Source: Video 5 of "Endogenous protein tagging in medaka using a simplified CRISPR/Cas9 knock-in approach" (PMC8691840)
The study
The authors insert fluorescent protein sequences into endogenous genes of medaka fish (Oryzias latipes), so that each tagged protein is made from its own locus, and film the resulting lines in living embryos.

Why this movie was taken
It is part of the first description of the g3bp1-eGFP line, in which eGFP is fused to G3bp1, a DNA/RNA-binding protein studied in cell stress. A living, anaesthetised stage 34–35 embryo, mounted in agarose, is filmed in the mid-trunk region, where the view includes epithelial and muscle cells. There is one panel, in grey scale; brightness is G3bp1-eGFP fluorescence. Imaging was on a laser-scanning confocal with a 20x objective and a temperature control box. The embryo starts at 21°C and is shifted to 34°C 60 min after the start; the temperature is printed at the top. The clock at top left (hours:minutes) runs from 00:00 to 16:30. Scale bar 50 µm.

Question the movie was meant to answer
Where is G3bp1-eGFP within the cells, and does its distribution change when the temperature is raised, and if so, when?

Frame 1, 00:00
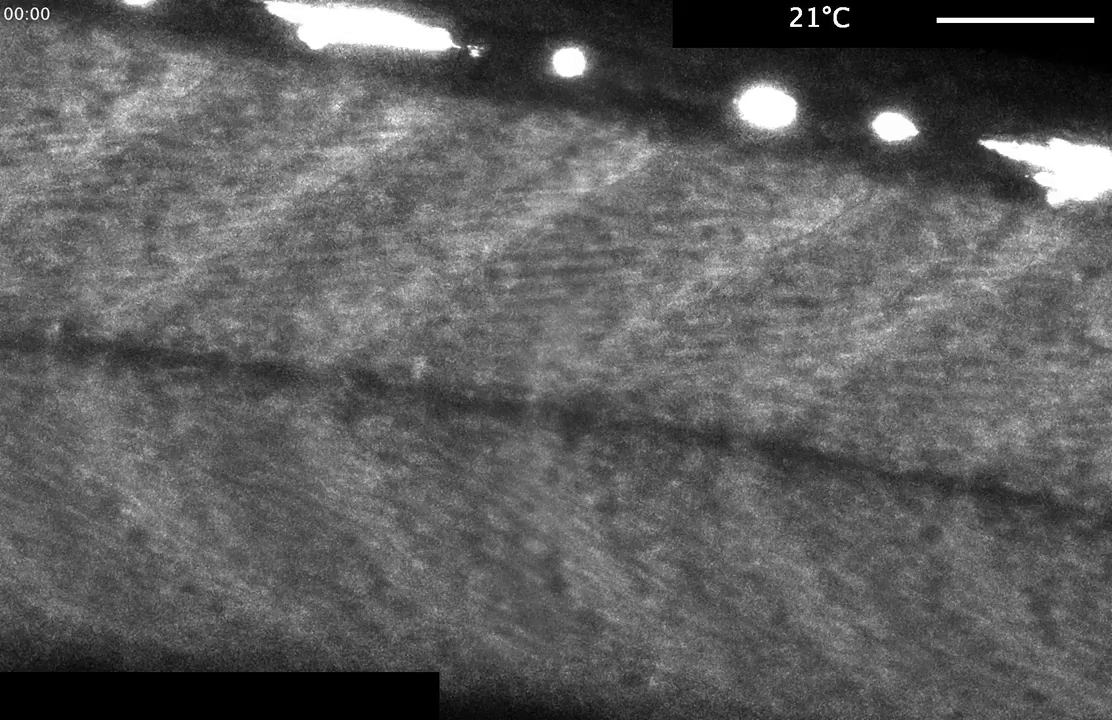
The trunk of this medaka embryo is built mainly from segmental blocks of muscle, the myotomes. They meet as chevrons along the dark line running the length of the flank, probably the horizontal septum dividing dorsal from ventral muscle, and they lie beneath a thin epithelial skin. Because eGFP is fused to G3bp1 at its own locus, brightness over these tissues reports the natural amount and location of the protein.

In other vertebrate cells, G3bp1 is mostly spread through the cytoplasm. When stress blocks translation initiation, ribosomes run off their mRNAs, and the exposed RNA binds G3bp1, which crosslinks it into condensates called stress granules. These usually form within minutes to an hour and dissolve on recovery. Moving this ectotherm from 21 to 34°C asks whether warmth alone crosses that threshold; medaka tolerate a wide temperature range, so it may not do so at once.

At 21°C the tissue looks unstressed: G3bp1 is diffuse, faintly streaked along the muscle fibres, with small dark ovals that may be nuclei excluding it, and no clear granules. The saturated bodies along the dorsal edge are far too large for granules and are probably autofluorescent pigment cells, so they say little about G3bp1.

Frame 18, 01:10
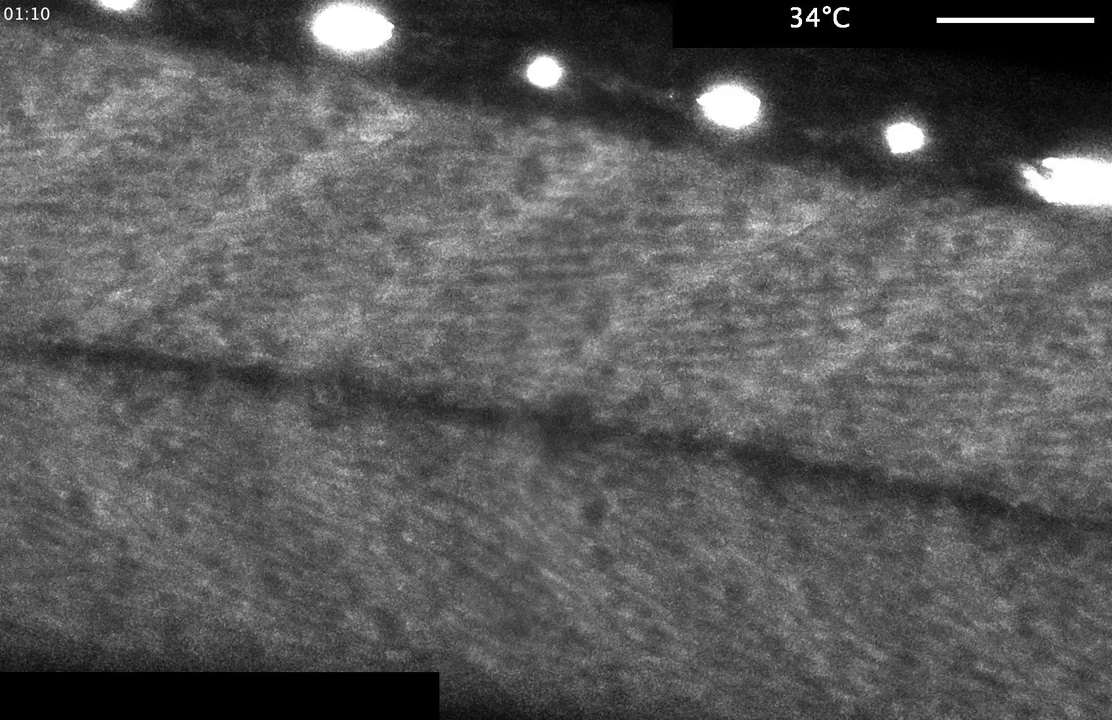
The muscle and skin cells have held G3bp1 in its diffuse state through the full hour at 21°C and the first ten minutes at 34°C. The protein still follows the fibre streaks and spares the small dark ovals, with no lasting puncta, and slight differences in texture are no larger than those between neighbouring baseline frames. The steady hour gives a useful control: mounting, anaesthesia and repeated laser scanning did not by themselves visibly condense G3bp1. Ten minutes is too early to judge the heat, since the tissue may still be warming toward the set temperature, and translation has probably not been blocked enough to release much free mRNA.

The dorsal pigment cells did respond, but before the warming. Two elongated, ragged bodies became more compact within about ten minutes, and one is now nearly round. Their pigment organelles were probably being drawn toward the cell centre, perhaps triggered by light or handling, which supports their identity as pigment cells, possibly leucophores.

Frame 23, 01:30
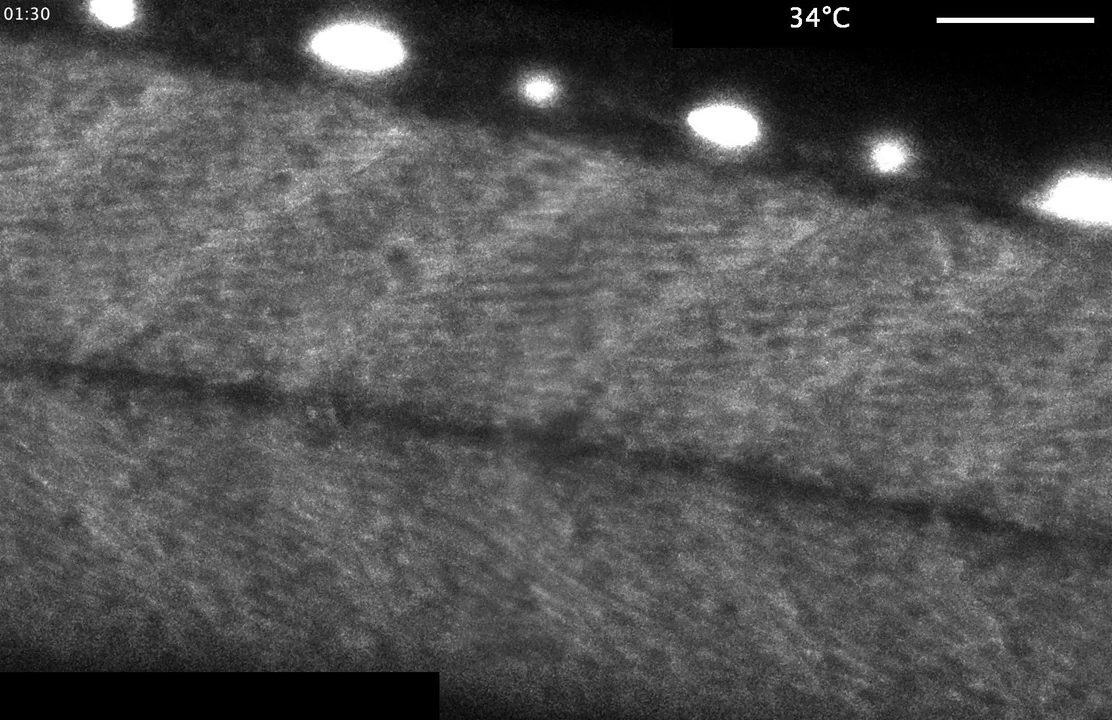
Half an hour into the warming, the muscle cells still keep G3bp1 dispersed through their cytoplasm. It remains streaked along the myotome fibres and thin in the small dark ovals, with no more lasting puncta than during the 21°C hour. In cultured mammalian cells, a severe heat shock or arsenite usually condenses G3bp1 within about this time, and in zebrafish embryos 42°C does so within ten minutes (PMC6826007). So 34°C has probably not yet freed enough untranslated mRNA to drive visible assembly. Chaperones may be buffering protein damage, or the stress may need to accumulate; granules too small for this objective also can't be excluded.

The skin can no longer be judged. The faint signal dorsal to the muscle, probably skin or fin fold, is nearly gone, the trunk has slid several micrometres since the warming began, and the small pigment cells blur, so the plane has probably left the surface layer rather than the epithelium losing G3bp1. A faint curved line near the dorsal edge of the muscle is too long and thin for a stress granule, and could be a skin-cell border.

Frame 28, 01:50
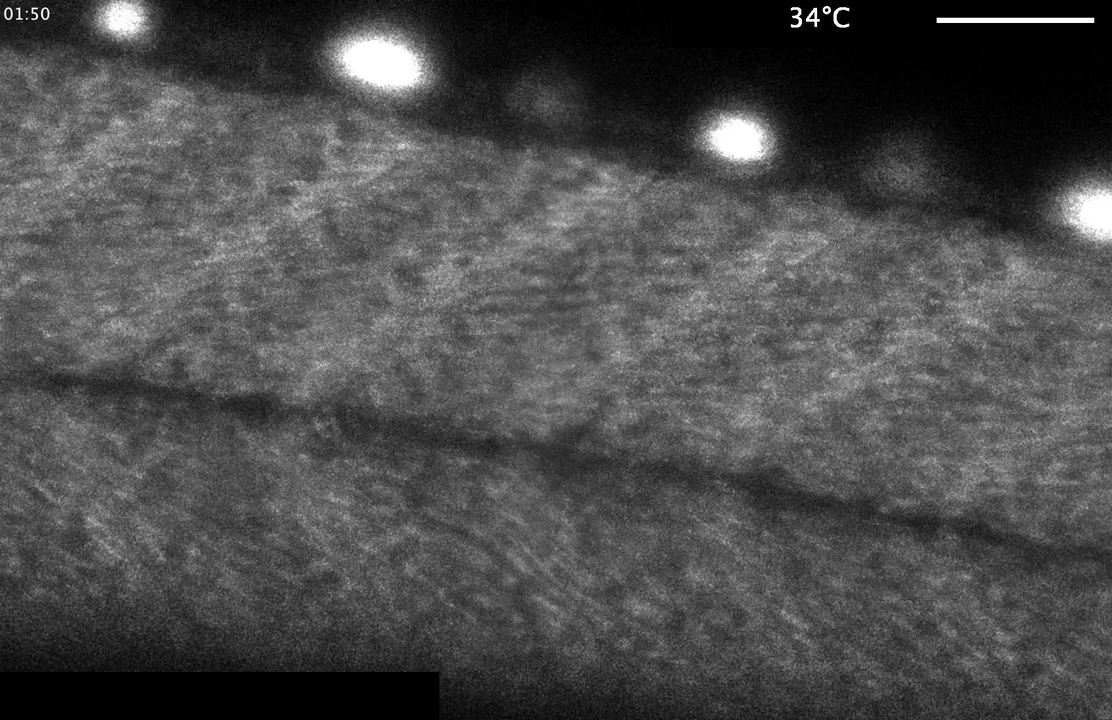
Fifty minutes into the warming, the muscle cells still hold G3bp1 dispersed. It keeps to the fibre streaks in the myotomes above and below the dark septum, stays low in the small dark ovals, and forms no lasting bright puncta. If 34°C is slowing translation, too little untranslated mRNA has probably been exposed to drive visible condensation. The embryo may be coping through chaperones, or may simply be within its tolerated range.

The two smallest pigment cells fade to broad, dim halos while their larger neighbours stay bright. Fading with broadening points to cells leaving the focal plane rather than losing pigment or dying, so the small cells probably sit at a different depth. The curved line at the dorsal muscle is gone too, which fits a focus shift. This plane may therefore sample less skin, so the absence of granules is firmer for muscle than for epithelium.

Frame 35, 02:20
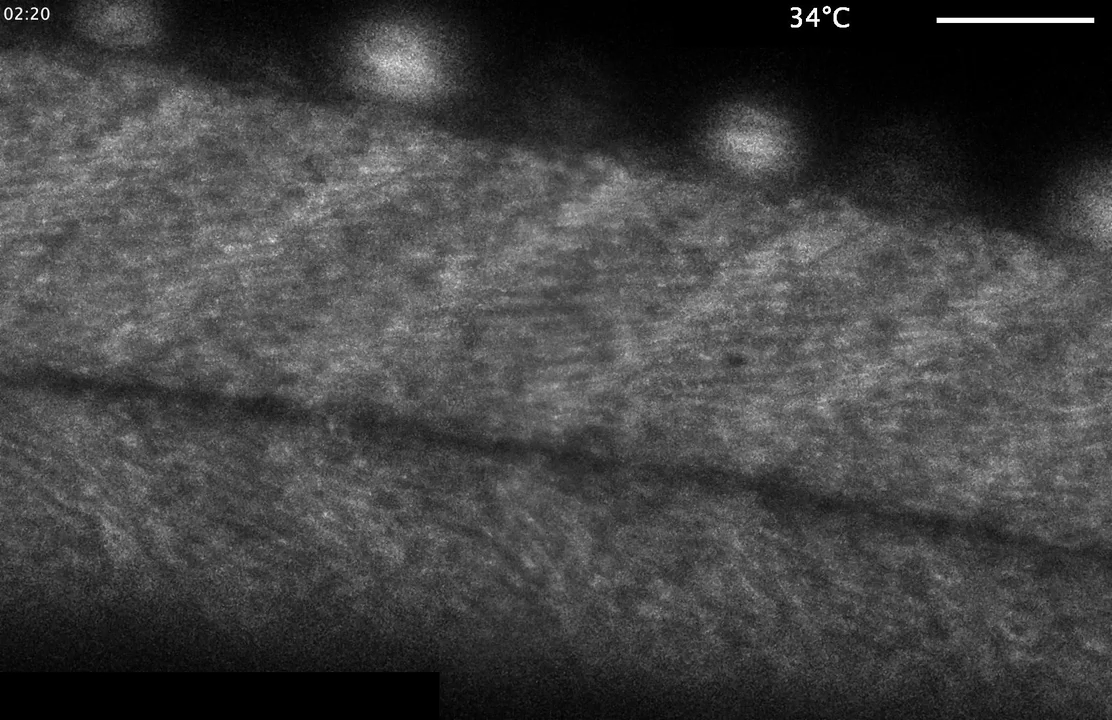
Eighty minutes into the warming, the muscle cells still keep most G3bp1 in its soluble, cytoplasmic state, but the first lasting puncta are probably appearing. They are small and faint, yet some now hold their place over consecutive time points ten minutes apart. Such spots are about twice as dense as at 21°C in the dorsal muscle and several times denser in the ventral muscle. A rapid, severe block in translation would be expected to have assembled many more granules by now, judging from cultured cells. A slow, partial release of mRNA from ribosomes at 34°C, with chaperones absorbing part of the load, would fit so gentle a start.

The timing calls for caution. The large pigment cells dim and broaden as their small neighbours did earlier, and the ventral muscle dims more than the dorsal, so the plane has just moved to another depth, perhaps through thermal expansion of the mount. Some of the new puncta may simply have been brought into view. One dark oval in the dorsal muscle, possibly a nucleus, becomes distinct and stays so, probably because the plane now cuts through it.

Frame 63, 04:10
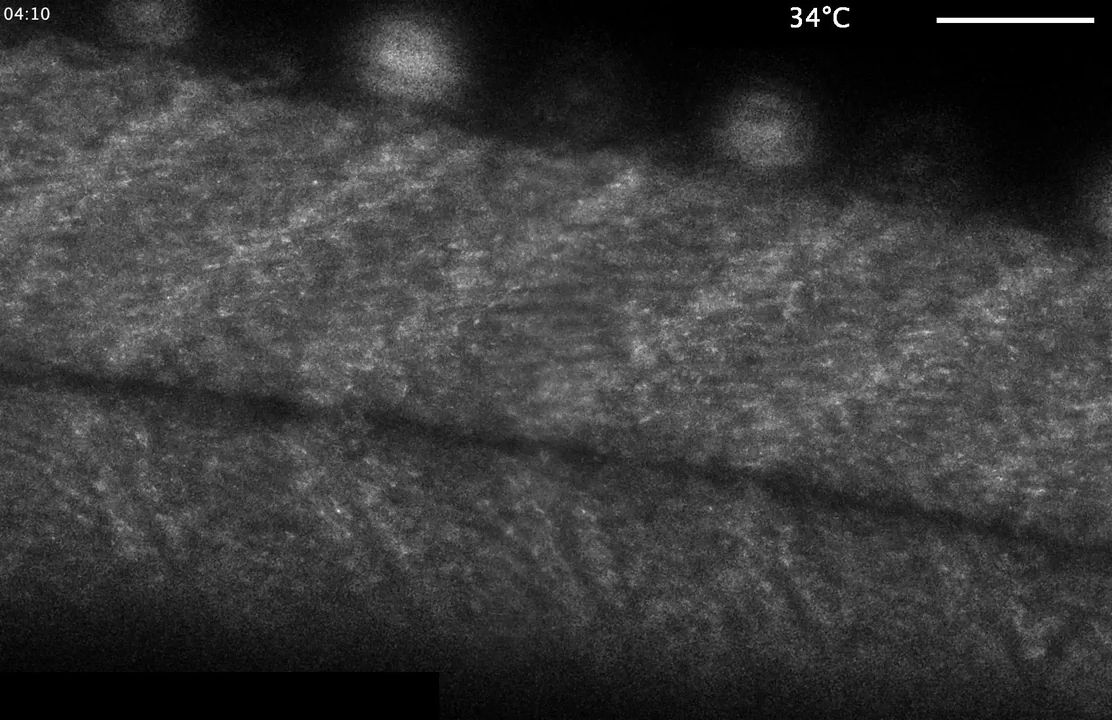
The muscle cells are condensing more of their G3bp1. Its even haze gives way to a grainy pattern as the sparse early puncta multiply steadily: lasting spots are already clearly above the 21°C level by 02:30, easy to see by eye at about 03:30, and scattered on both sides of the septum by 04:10. In the dorsal muscle their density rises roughly threefold between 02:30 and 04:10. They lie mostly along the fibre streaks and the brighter oblique bands, possibly the fibre ends near segment boundaries, where more cytoplasm may fit between the myofibrils.

The tissue between them dims, as expected if soluble G3bp1 is being drawn in, though bleaching or depth could contribute. These are probably early stress granules, built as warmth slows translation initiation and frees mRNA for G3bp1 to crosslink. The gradual rise suggests a load that builds up rather than a switch. In other work, medaka at 33°C already induce hsp70 and hsp27 (PMC6502851), so a heat-shock response at 34°C is plausible. Yet zebrafish held at 35°C for six hours formed no granules in midbrain or retina (PMC6826007), so tissue and species matter.

The dark oval disappears and the pigment cells keep dimming, so depth may still be changing. The trunk no longer slides sideways, however, and the puncta keep multiplying, so focus alone is a weaker explanation.

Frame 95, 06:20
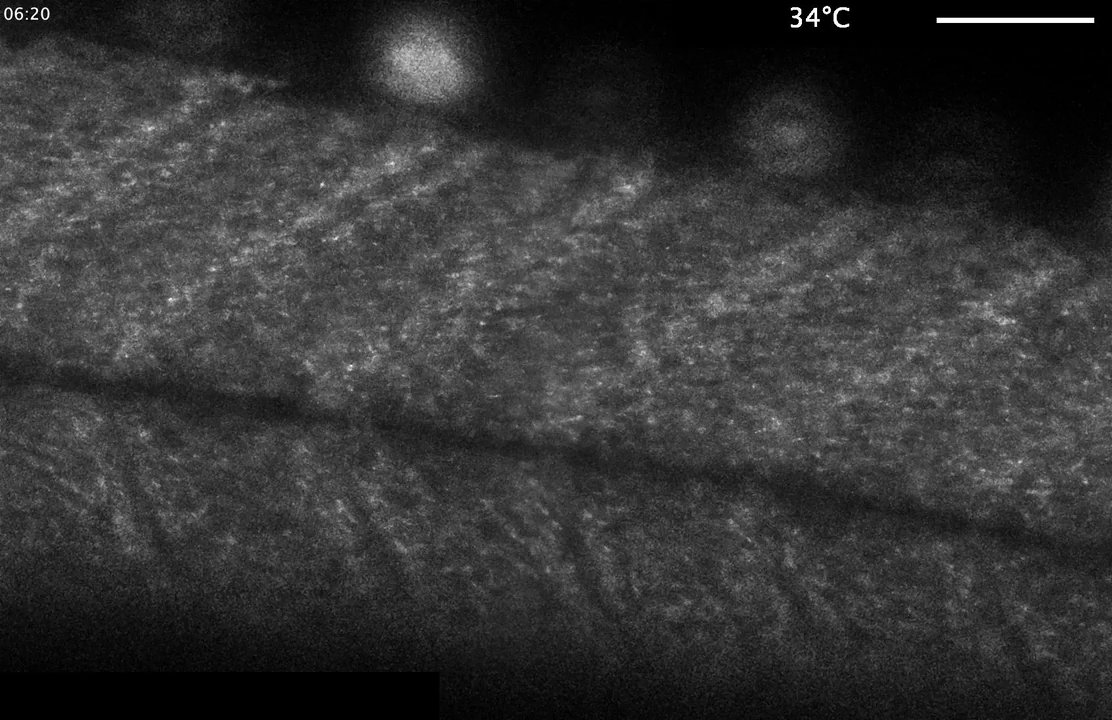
The muscle cells keep shifting G3bp1 from its soluble pool into small condensates, slowly and without a sudden switch. Over five hours into the warming, the grain has persisted and coarsened: puncta are more numerous above and below the septum, and the fibre cytoplasm between them looks darker. Individual puncta are hard to follow, but a bright cluster on an oblique band near the dorsal edge holds its place from about 05:30 to 06:20, which favours real assemblies over noise and strengthens the stress-granule reading.

The puncta stay small and mostly aligned with the fibres. Tightly packed myofibrils probably confine them to narrow strips of cytoplasm and limit fusion, while a partial slowing of translation would supply free mRNA only gradually.

Depth is still drifting: one large pigment cell fades to a faint ring while its neighbour stays bright, and a ragged process comes into view at the dorsal muscle edge. Sharper focus could therefore account for some of the added contrast.

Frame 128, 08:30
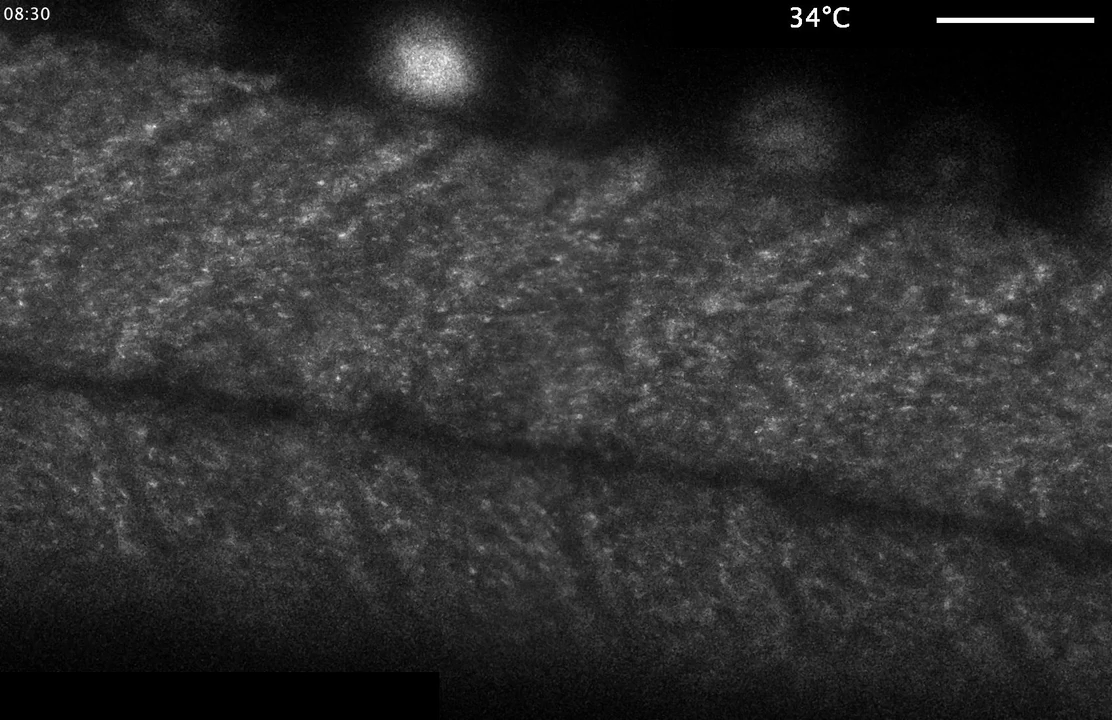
The muscle cells go on condensing G3bp1 seven and a half hours into the warming, but more slowly than before. Lasting puncta become about a fifth to a quarter denser between 06:20 and 08:30 on both sides of the septum. The average punctum hardly brightens, so the change lies more in number than in strength. The cytoplasm between them keeps darkening, which fits continued transfer from the soluble pool, though loss of out-of-focus haze would look similar. The even haze does not return.

One bright punctum on an oblique band of the dorsal muscle holds its place throughout these two hours, and the bright cluster on another band near the dorsal edge is still there, so at least some are stable structures rather than noise. A single lasting spot could also be an autofluorescent body.

In cultured cells, stress granules exchange G3bp1 with the cytoplasm even while they persist. A slowing rise would fit a partial slowing of translation in which mRNA enters the condensates only slightly faster than it leaves, with chaperones probably limiting further damage.

The small pigment cells show as dim rings, so the plane may still be shifting a little, but the grain survives this.

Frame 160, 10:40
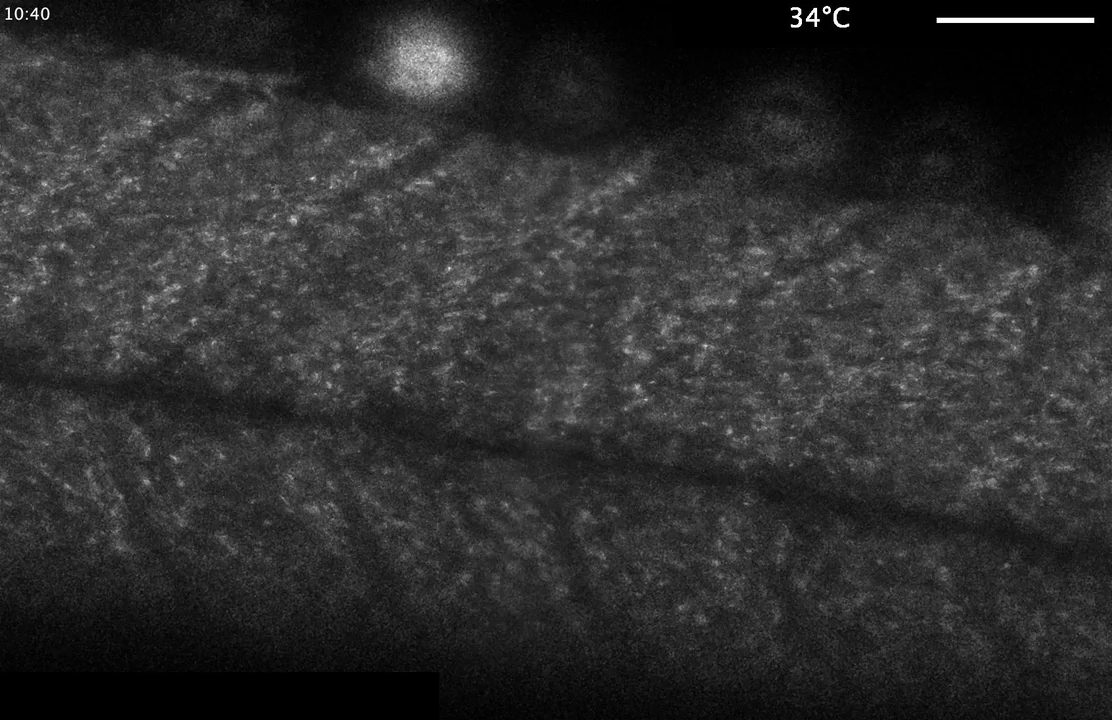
The muscle cells bring their partly condensed state close to a steady level nearly ten hours into the warming. The dorsal muscle still gains a few lasting puncta, about a tenth more than at 08:30, while the ventral muscle has stopped gaining. The puncta stay small along the fibres, neither merging into larger bodies nor dissolving back into an even haze. With the heat unrelieved, initiation is probably still partly slowed, feeding mRNA into condensates almost as fast as it leaves.

Individual puncta differ in permanence. The bright one on an oblique band near the dorsal edge holds its place to 10:40 and has been in view for more than six hours, so it could be a very stable granule or an autofluorescent body. Another, on the next band, loses prominence by about 10:00, while a neighbouring spot that was already visible brightens between about 09:20 and 10:20 and remains. Across the muscle, the pattern is still recognisable after an hour but has partly changed after three. This would fit granules assembling and dispersing within a stable population.

The pigment cells, however, stay blurred into rings and the ragged dorsal process looks longer, so puncta may simply be drifting through the focal plane; turnover remains a guess.

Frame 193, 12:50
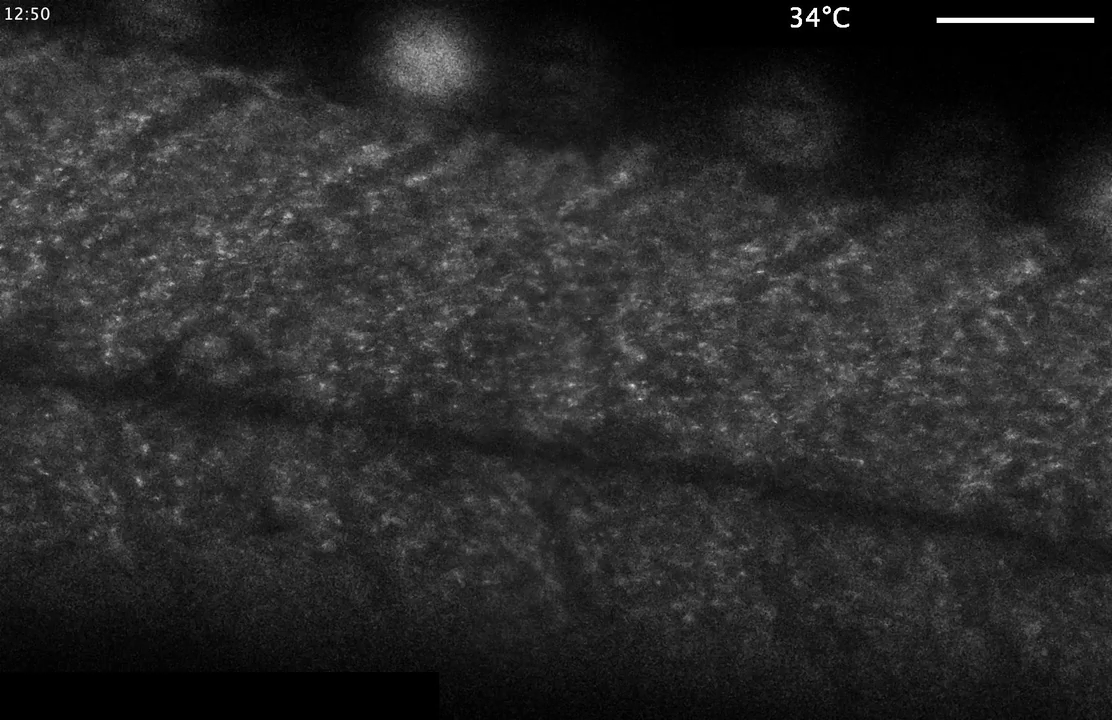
The muscle cells still hold G3bp1 partly condensed almost twelve hours into the warming. Small puncta remain along the fibres above and below the septum, without clear growth, fusion or return to an even haze. In cultured cells, granules can dissolve during continuing stress if cells restore translation initiation, for instance by reversing eIF2α phosphorylation or raising chaperones. No such recovery shows here, so initiation probably remains partly slowed, though this movie doesn't measure it.

The spot that brightened from about 09:50 on a dorsal oblique band keeps its place throughout, softening after about 11:20, while fainter specks come and go between time points. A spot lasting three hours could be a granule that exchanges G3bp1 while staying trapped between myofibrils, or an autofluorescent body. It shows that turnover is not uniform, if it occurs at all.

A pale, rounded patch emerges in the dorsal muscle beside the septum from about 11:40; given the drifting depth, it is probably a different cell or fibre entering the plane, not condensing G3bp1.

